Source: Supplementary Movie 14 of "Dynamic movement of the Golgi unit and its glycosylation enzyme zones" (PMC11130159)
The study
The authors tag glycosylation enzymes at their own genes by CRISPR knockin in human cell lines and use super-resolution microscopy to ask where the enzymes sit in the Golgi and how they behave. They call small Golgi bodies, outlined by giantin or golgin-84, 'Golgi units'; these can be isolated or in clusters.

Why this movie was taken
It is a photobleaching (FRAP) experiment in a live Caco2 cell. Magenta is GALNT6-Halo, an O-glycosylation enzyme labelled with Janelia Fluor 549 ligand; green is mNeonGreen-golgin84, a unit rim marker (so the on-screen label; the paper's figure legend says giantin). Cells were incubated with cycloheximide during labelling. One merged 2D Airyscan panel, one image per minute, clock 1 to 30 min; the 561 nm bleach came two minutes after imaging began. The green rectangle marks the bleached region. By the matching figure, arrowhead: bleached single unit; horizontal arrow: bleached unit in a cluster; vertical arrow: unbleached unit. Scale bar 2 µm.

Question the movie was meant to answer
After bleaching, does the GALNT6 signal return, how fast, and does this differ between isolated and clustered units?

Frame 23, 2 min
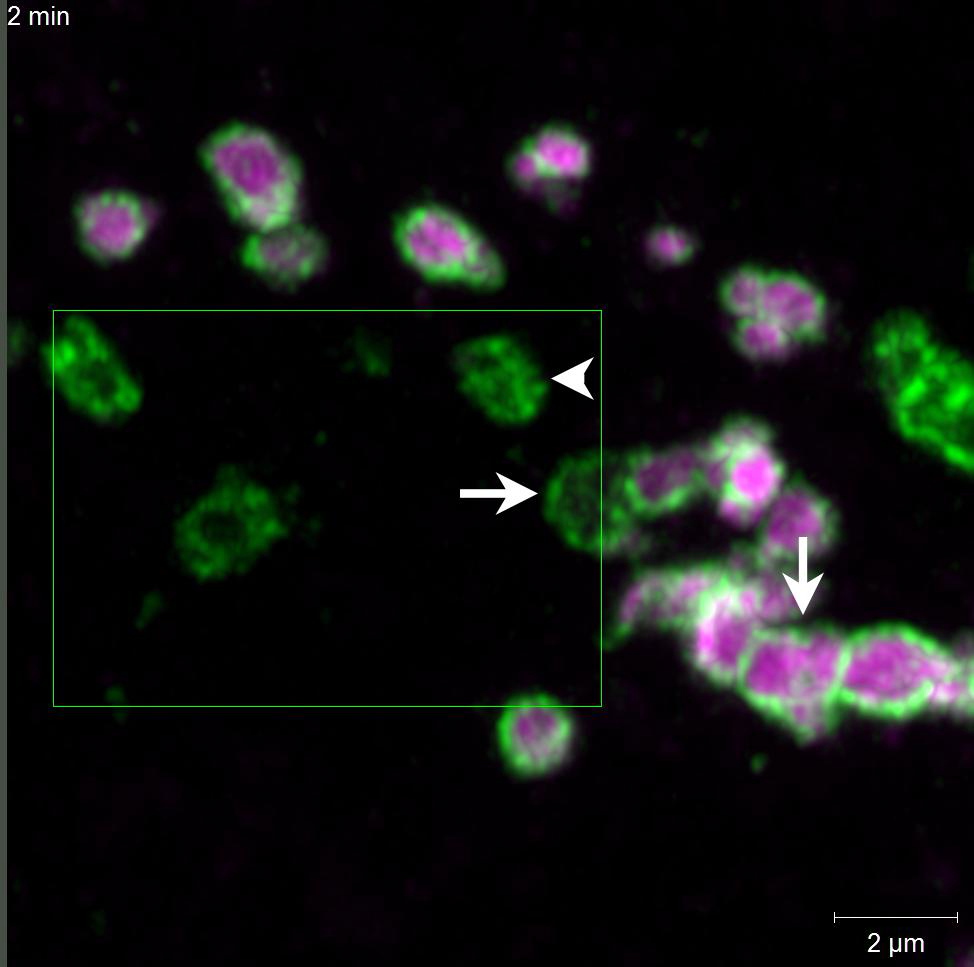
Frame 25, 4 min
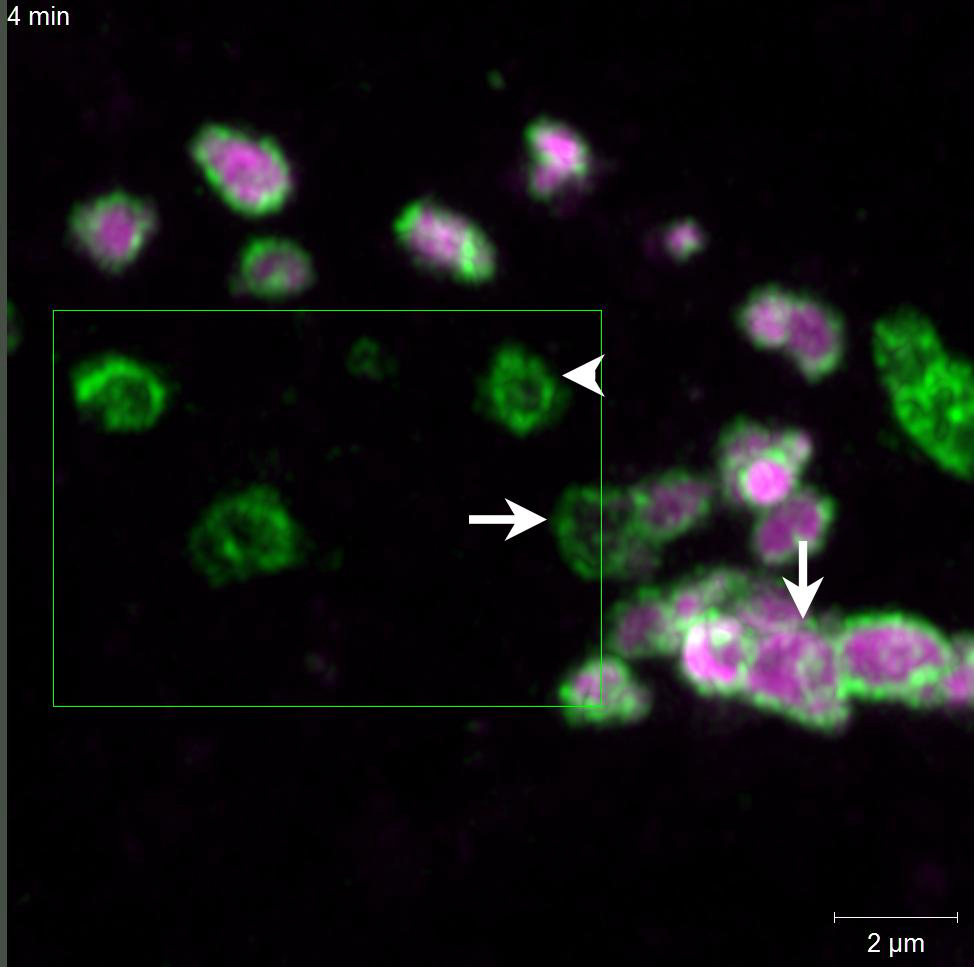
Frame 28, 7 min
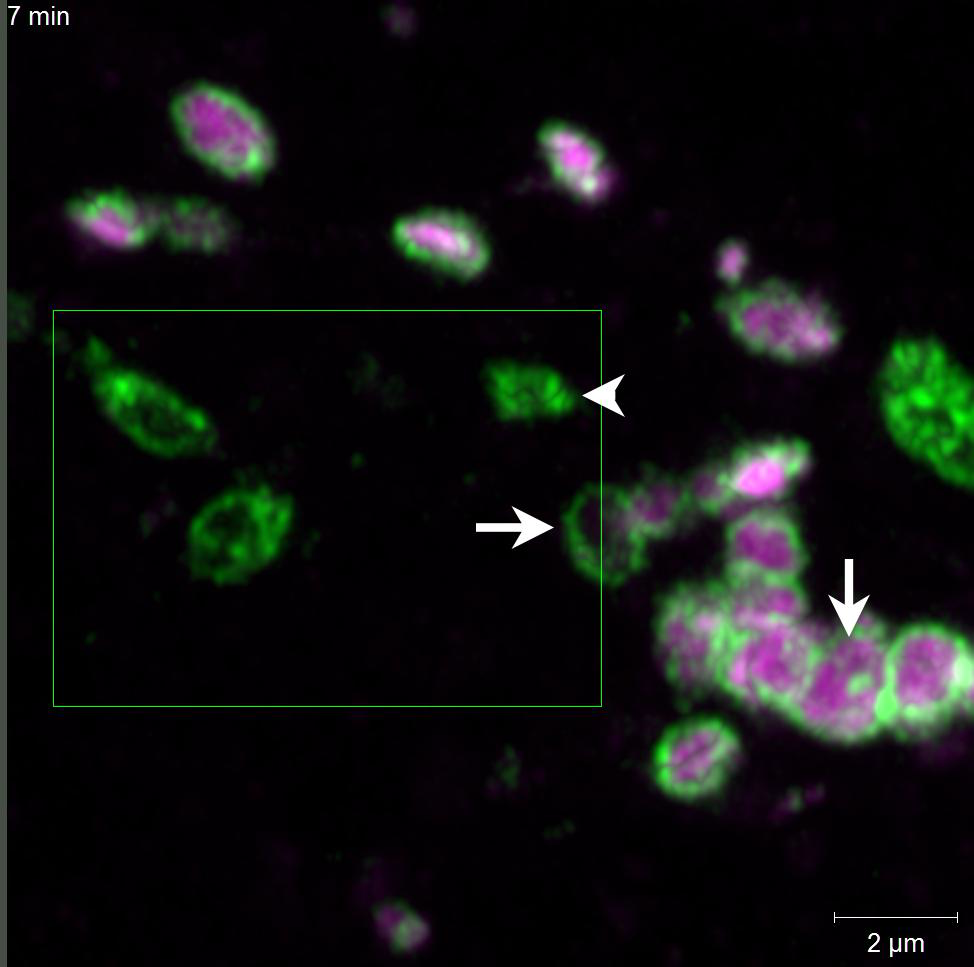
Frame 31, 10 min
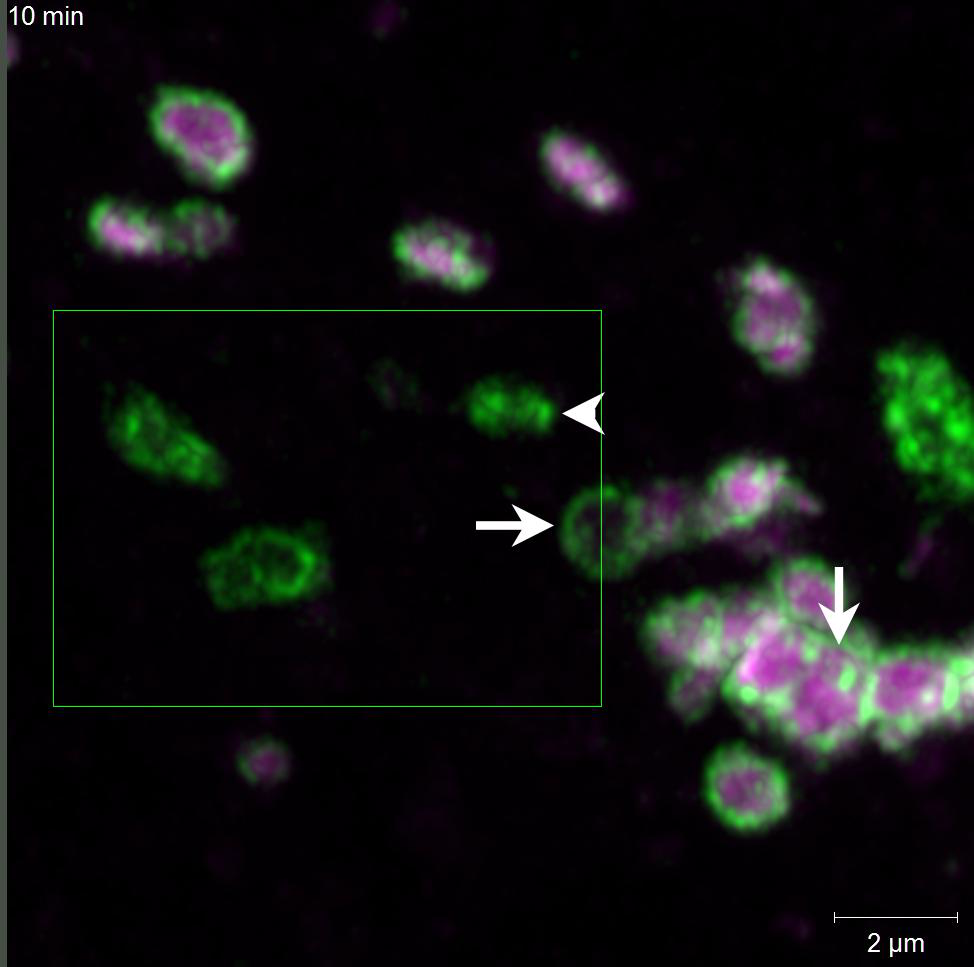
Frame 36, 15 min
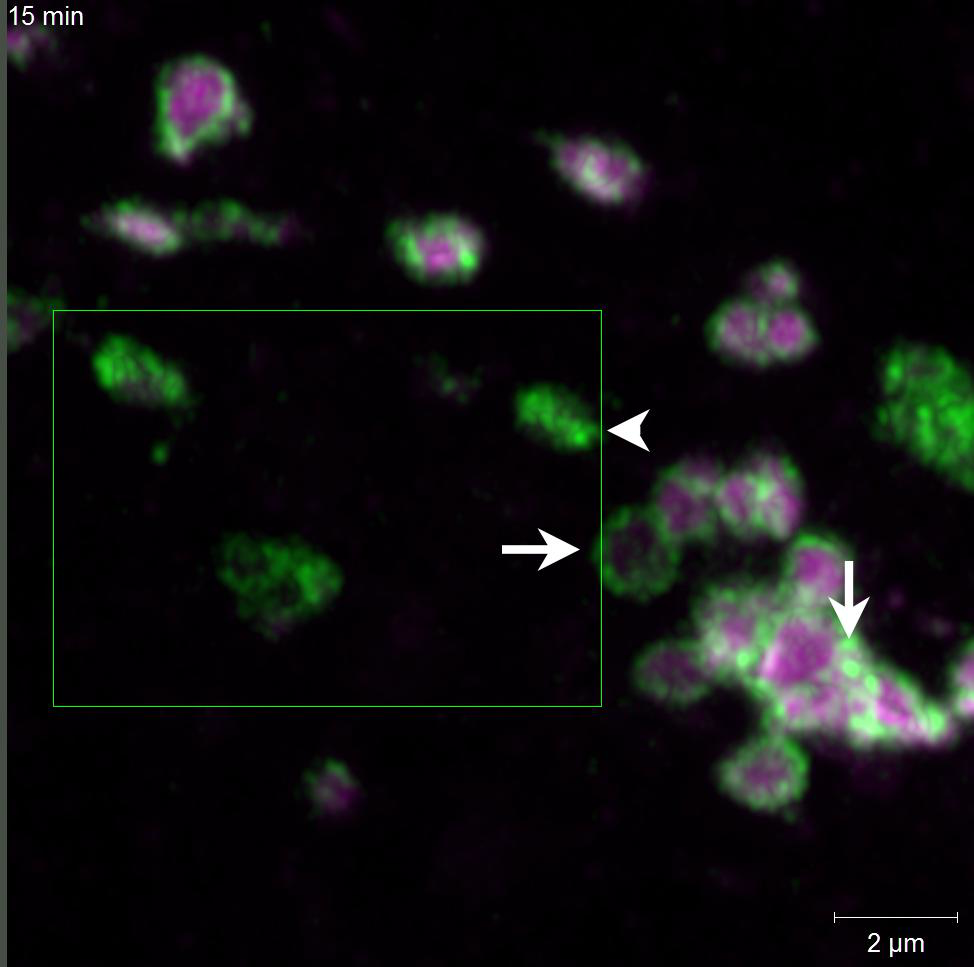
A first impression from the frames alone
GALNT6 returns to an isolated unit without visible contact, about as slowly as to a unit touching a labelled neighbour. Seen: the isolated unit's enzyme signal rises from about 3% to about 30% of its starting value while no labelled unit is seen touching it. The chain-end unit, in contact with a labelled neighbour until about 24 min, reaches only about a quarter by 25 min. Known: membrane diffusion across about 1 µm of continuous membrane takes seconds to tens of seconds. Inference: contact is not the limiting step, so exchange probably runs through small carriers, brief tubules or the ER, and each unit behaves as a mostly closed enzyme store. Dye reactivation and completed labelling of unbound Halo are alternatives.

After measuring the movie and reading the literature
Enzyme slowly refills separate Golgi pieces too
After bleaching, a sugar-adding enzyme slowly reappeared in 3 of 3 separate Golgi pieces in one cell, about as slowly as in the one bleached piece measured that touched a bright neighbour; the authors had already plotted and stated this.

The experiments that would settle the mechanism are missing: no GALNT6 cell was bleached completely, and no transport step was blocked. What follows is one cell for GALNT6 and one for XYLT2.

In that GALNT6 cell, 3 of 3 isolated bleached units regain enzyme signal. The arrowhead unit climbs almost linearly from about 2% to 20% of its start, or 31% after correcting for fade; the others reach 28% and 24% corrected. Green does not rise with the magenta, so bleed-through and refocusing are poor explanations. Mask choice shifts the raw values between 18% and 25% for the arrowhead unit.

The only chain-end unit measured starts higher, at 12.6%, from spill or incomplete bleaching. After fade correction it gains 1.12% per minute, within the 1.02-1.33% of the isolated units. Its raw slope looks lower only because the higher starting signal fades. Its neighbour stays twice as bright after 20 minutes, though the difference narrows from about fivefold. Some lateral flow is therefore possible, but no fast mixing is seen.

Some evidence points the other way. In the paper's five-unit averages, clustered units run at about twice the isolated ones for the first 10-15 minutes before the curves converge. Contact may help early, and one chain-end unit cannot exclude it. A small faint body also lies against the arrowhead unit around frames 37-46, although recovery had already begun.

Dye return is the main technical rival. The isolated XYLT2 unit, with the same tag and dye, shows 2% or less until frame 38 and 8% or less later, after correction. That argues against general dye return. It is one unit in a fading movie; the paper's isolated XYLT2 average rises late to 0.1-0.25, and my tracking of the clustered XYLT2 unit did not reproduce its strong recovery.

The first reader's inference is thus partly supported: in this cell, lasting contact with a bright unit is not needed. Carriers, ER cycling and brief tubules are all untested, and 'mostly closed store' overstates it.

The source paper already states that both kinds of unit recover very slowly and plots it in Fig. 7c. Its Supplementary Fig. 7 could not be opened. Contact-free exchange of Golgi enzymes, by COPI-containing carriers, is known from fused cells (PMC3787390). What remains is a modest idea that GALNT6 and XYLT2 differ in how they reach isolated units. The contrast is printed, the mechanism is untested, and I score it low.

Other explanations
Dye return or late labelling of free Halo: about 18%. For: a smooth rise in all 3 isolated units, wherever they sit. Against: the XYLT2 isolated unit, 2% or less corrected until frame 38, and the paper's XYLT2 isolated average below about 0.07 until 18 min. Weakness: one unit, a strongly fading movie, and that average later rises to 0.1-0.25. My own tracking of the clustered XYLT2 unit found only a noisy, brief peak of 0.3, so it is a poor positive control for that measurement.
Unseen contacts or tubules, including the small body: about 17%. Against: the rise starts before frame 37 and shows no clear step.
Green bleed-through, focus or display: about 5%. Against: magenta rises more than tenfold while green is flat or falls; R-G correlation 0.00, 0.16 and -0.53; bleed-through is capped near 2% by the first post-bleach frame.
New synthesis: unlikely; cycloheximide was present during labelling, but whether it stayed during imaging is not stated in the passage read.

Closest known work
PMC11130159 (source, opened): same observation, stated and plotted. Nothing is left as new in the observation itself.
PMC3787390 (opened): in fused HeLa cells with cycloheximide, Golgi glycosyltransferases pass between separate Golgi, by COPI-containing carriers. With H89, bleached Golgi recovered 34 ± 9.9% at 30 min in fused cells (n=5; GFP-tagged cargo) and 7.2 ± 6.5% in unfused (n=4). Same: contact-free exchange on a similar timescale. Different: overexpressed markers, 20 °C, whole Golgi, cargo in the FRAP. What remains: endogenous GALNT6, single units within one Caco2 cell.
PMC6713163 (opened): review citing Cole 1996 and Puthenveedu 2006 for ribbon continuity by FRAP; those were not opened.
PMC4169462 (abstract only): photoswitching can mimic FRAP recovery.

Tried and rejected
Automatic segmentation merged arrows with units; replaced by hand-seeded tracks. My earlier comparison of raw slopes was misleading and is replaced by fade-corrected ones. Two near-zero gaps were checked by eye and rejected as mask errors. A cluster at the right edge, outside the drawn box, was bleached too and reached about 16% by frame 41, but then leaves view. A second bleached XYLT2 unit (10-28%, noisy) touched neighbours and is no control. Tracking of the clustered XYLT2 unit did not reproduce the strong recovery in Fig. 7c.

